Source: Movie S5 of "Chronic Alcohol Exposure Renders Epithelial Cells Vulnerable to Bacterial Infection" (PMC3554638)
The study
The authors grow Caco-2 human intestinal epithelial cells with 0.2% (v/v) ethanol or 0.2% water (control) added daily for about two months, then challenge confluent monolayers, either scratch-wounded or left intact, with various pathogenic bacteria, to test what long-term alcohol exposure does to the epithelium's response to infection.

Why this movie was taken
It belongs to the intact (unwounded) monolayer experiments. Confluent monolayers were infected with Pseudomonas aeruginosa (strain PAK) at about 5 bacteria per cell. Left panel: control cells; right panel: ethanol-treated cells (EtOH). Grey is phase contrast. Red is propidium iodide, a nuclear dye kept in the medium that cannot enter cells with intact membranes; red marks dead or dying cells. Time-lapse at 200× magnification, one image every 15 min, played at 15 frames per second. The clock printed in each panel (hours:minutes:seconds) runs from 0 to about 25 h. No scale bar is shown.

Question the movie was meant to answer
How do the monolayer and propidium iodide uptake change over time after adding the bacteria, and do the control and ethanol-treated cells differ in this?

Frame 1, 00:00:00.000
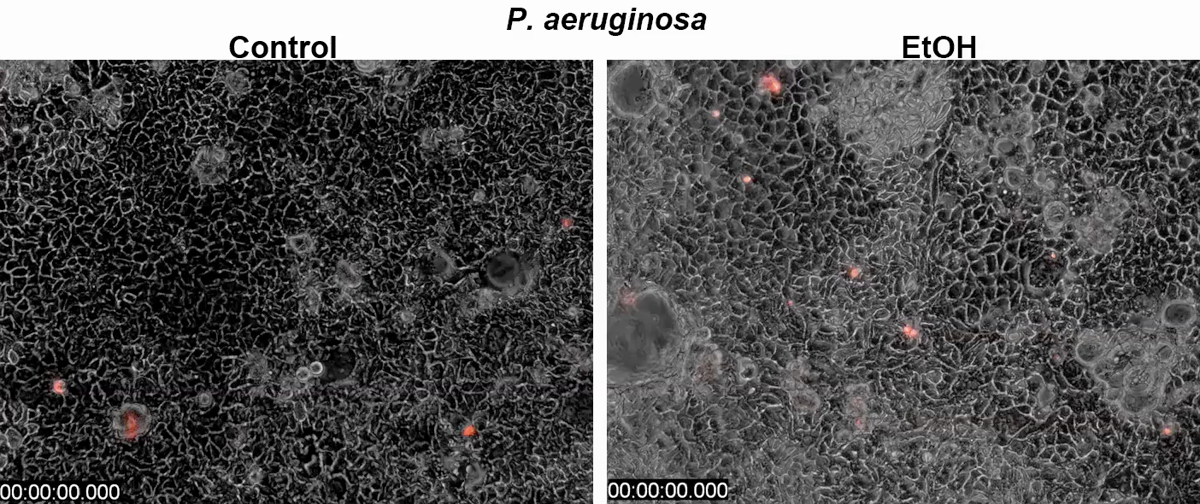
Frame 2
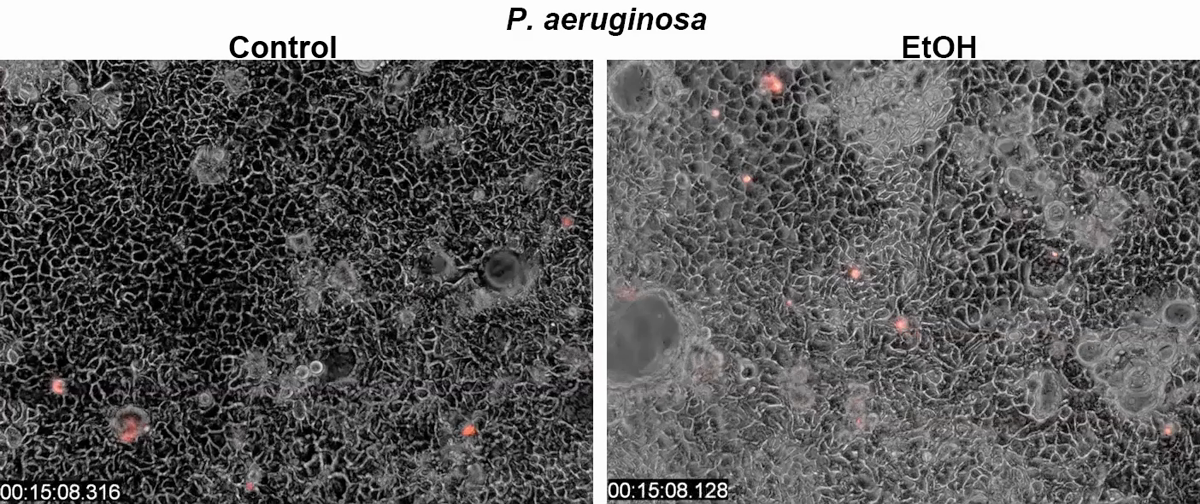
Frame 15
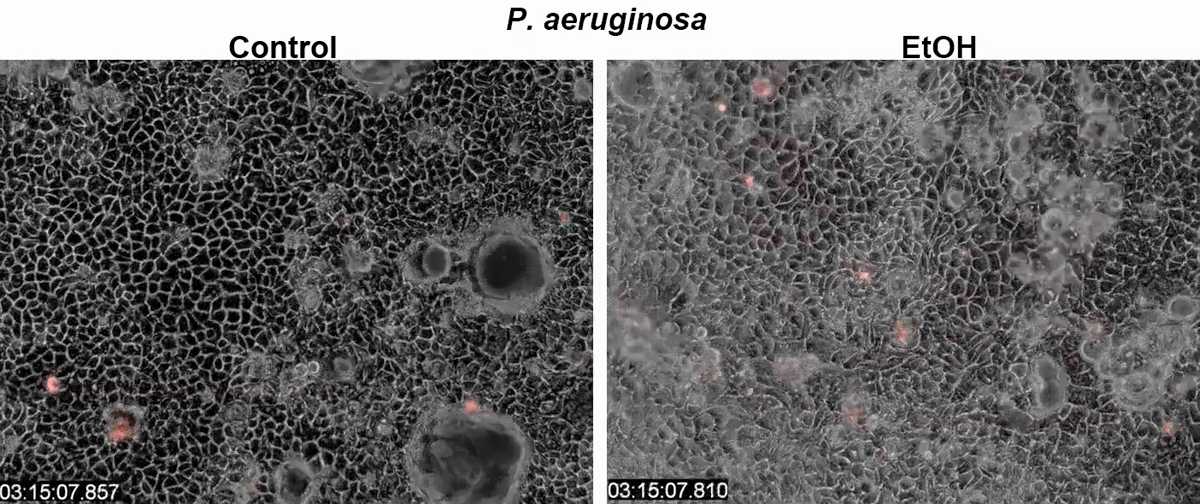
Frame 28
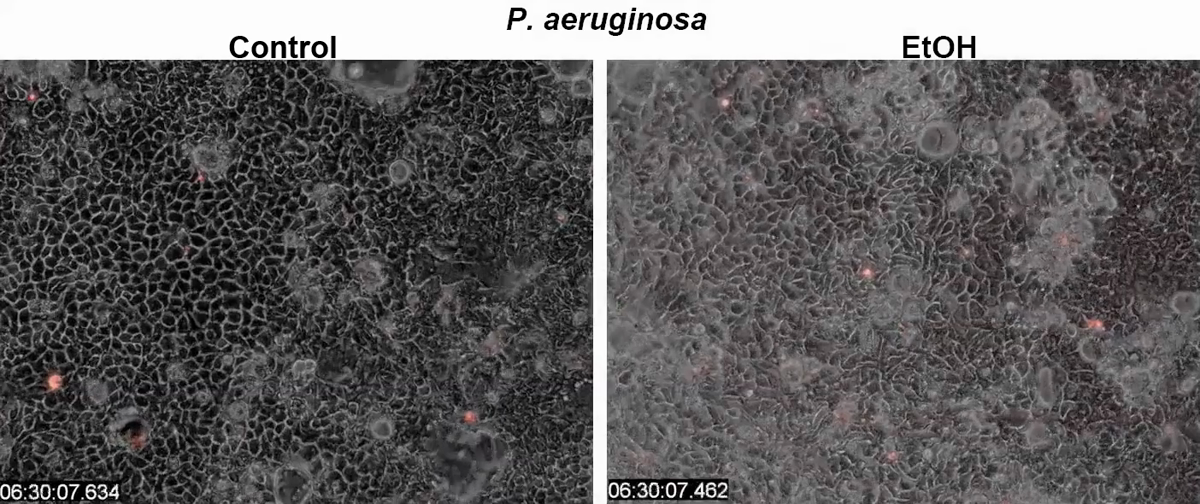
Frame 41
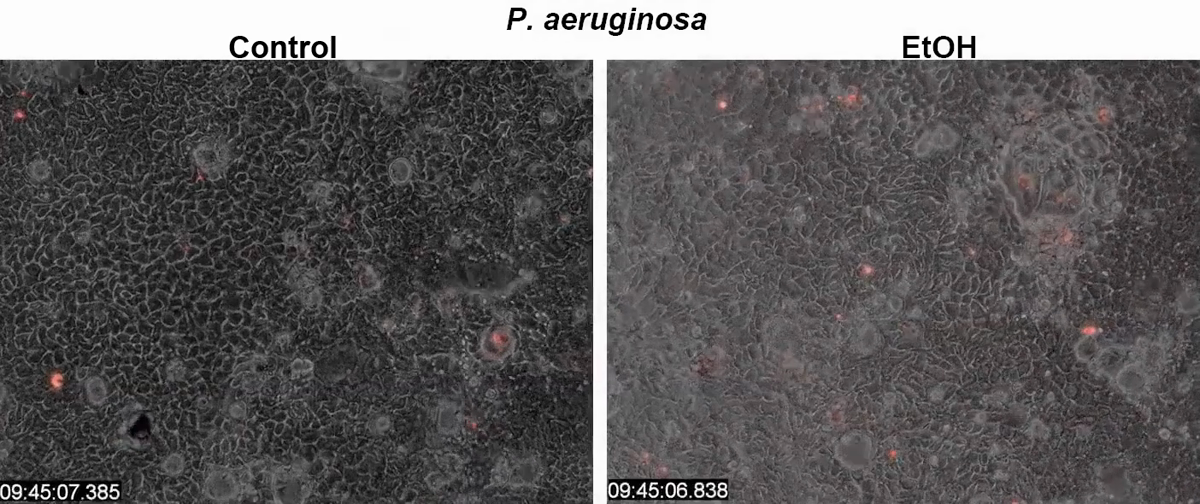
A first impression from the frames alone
Cell organisation visible before injury appears to predict which territory fails first. Seen: from the first hours the control field is divided into a regular cobblestone half and a less ordered, finer half with domes and blisters. Openings and clustered death from about 14:00 arise mainly in the less ordered half. In the ethanol field, cells on the field-edge side of the raised cluster are smaller and darker than those on the opposite side. Most of that side is stained by 19:00, while a strip across the gap still excludes dye at 25:00. Inference: local differentiation, packing or junction maturity may set susceptibility before bacteria act, which would confound a one-field ethanol comparison. The late death in the control's opposite lower corner shows that the rule is incomplete.

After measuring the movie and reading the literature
Blurry control cells died before neighbouring cobblestone cells
In one control field of intestinal cells, areas that looked fine-textured and low in contrast before injury took up the death dye hours before crisp cobblestone areas, but this held in only one of six bacteria-exposed fields and cell size predicted nothing.

The first reader proposed that the patchwork visible in each monolayer before injury predicts where P. aeruginosa kills first. This holds in one of six infected fields, for texture and not cell size. The decisive tests, more PAK fields and time-zero junction staining, cannot be run from these files.

In the control field a crisp cobblestone left half adjoins a finer, lower-contrast right half with blisters. By 19:00, 19 of 35 lowest-contrast tiles had stained but only 1 of 35 highest-contrast tiles; by 25:00 the counts were 33 and 17. The texture marks delay, not lasting protection. Because death appears near earlier death, I allowed for distance to several early foci and for testing six features. Coarseness survived (0.44-0.46, corrected p=0.002); border contrast did not (0.23, p=0.09 with five foci). Contrast also predicted onset within the left half (p=0.023) but not within the right (p=0.27).

Cell size fails in both fields: the smallest- and largest-celled tiles stain equally (11/36 vs 12/35 control; 23/35 vs 22/36 ethanol), and the early-dying control region is not smaller-celled.

The ethanol field does not follow the rule. Its dark right strip does die early, but has the highest contrast of the boxes measured and cells no smaller than the adjacent middle region. By 19:00, 22/35 low- and 28/35 high-contrast tiles had stained, and its halves disagree in sign. An opening forms at the raised cluster and neighbours stain after it.

Elsewhere, S. aureus and Listeria fields do not repeat it: S. aureus ethanol leans that way for contrast (p=0.028; 0.056 after position) but coarseness is flat. The uninfected movie shows nothing. Optics and bacteria differ, so these are weak negatives.

What is seen is an association in one field. That local architecture caused it, through junctions, packing in height or differentiation, is untested. A chance overlap of two or three patches with a few foci is a serious rival; focus or height, and uneven bacteria, are not excluded.

The source paper shows these fields in Fig. 4A but plots only whole-frame dye from three experiments (Fig. 4B), so its ethanol conclusion does not rest on this field pair. It relates poor ZO-1 to more damage between treatments (Fig. 2). The nearest paper opened, PMC4699652, already shows P. aeruginosa exploiting existing junction weak points and spreading radially. What remains is one unreplicated patch-scale example.

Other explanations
1. Coincidence of two or three large patches with a few foci, then spread (about 30%). For: distance to nearest early focus tracks onset (0.44-0.49) and weakens contrast to p=0.09; no repeat in 5 other infected fields. Against: coarseness survives that correction; contrast holds within the left half (p=0.023), though not the right (p=0.27).
2. Uneven bacterial density (about 10% as sole cause). For: bright puncta at 14:30-16:00 track dye burden (0.28-0.37) and low starting contrast. Against: puncta at 11:30-13:00 do not; contrast still predicts after puncta (-0.34 to -0.42), puncta add 0.18 or less after contrast. Puncta identity is unknown, so the proxy is poor and bacteria were not counted.
3. Optics: focus, blister height or meniscus (about 10% as sole cause, a caveat throughout). For: brightness also correlates (burden 0.42; 0.31 after position) and the ethanol panel is hazier. Against: frames 3-15 agree and excluding raised tiles leaves -0.40 to -0.45. Absence of focus stacks leaves it open.
4. Raised clusters/blisters as weak points. For: the ethanol gap opens at the raised cluster (frames 40-54). Against: raised area did not match openings overall (EtOH 0.42 vs null 0.40, p=0.34; control 0.31 vs 0.41, p=0.98), but the opening mask wrongly took intact cobblestone as open, so this is not a valid negative.

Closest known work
Nearest, opened: PMC4699652 (Golovkine 2016). P. aeruginosa crosses MDCK layers at cell-division or extrusion sites where junctions are discontinuous, then spreads radially beneath; A549 layers with immature junctions are entered at many points. Same: pre-existing weak points decide entry and damage spreads from them. Differs: single-cell sites and different cell lines. Left as new: only a patch-scale, label-free texture correlate of dye timing within one Caco-2 field.
PMC5158079, opened: PAK attaches almost exclusively to extruded apoptotic cells at multicellular junctions; adhesion, not killing.
Not opened, abstract only: PMC10710423, bacteria adhere near outer edges of micropatterned monolayers; PMC10912784, population context sets interferon response, no bacteria; PMC4816407, PAK at scratch wounds.
No paper found forecasting death site from pre-infection phase texture in Caco-2 (limited open-access search).

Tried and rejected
Cell area, solidity, eccentricity: none survive. Contrast as an independent predictor: weakened by multiple foci. Coarse/fine ratio: not significant after position. Coarseness in S2, S6, S7 and S5 EtOH: no relation. Puncta as bacterial density: weaker than texture. Raised area vs openings: mask invalid. First burden script returned nothing, rewritten (23). Raw red thresholds overcount late ethanol glow, so locally contrasted nuclei were used. Could not be run: second PAK intact fields, time-zero ZO-1/E-cadherin staining, bacterial counts, focus stacks.

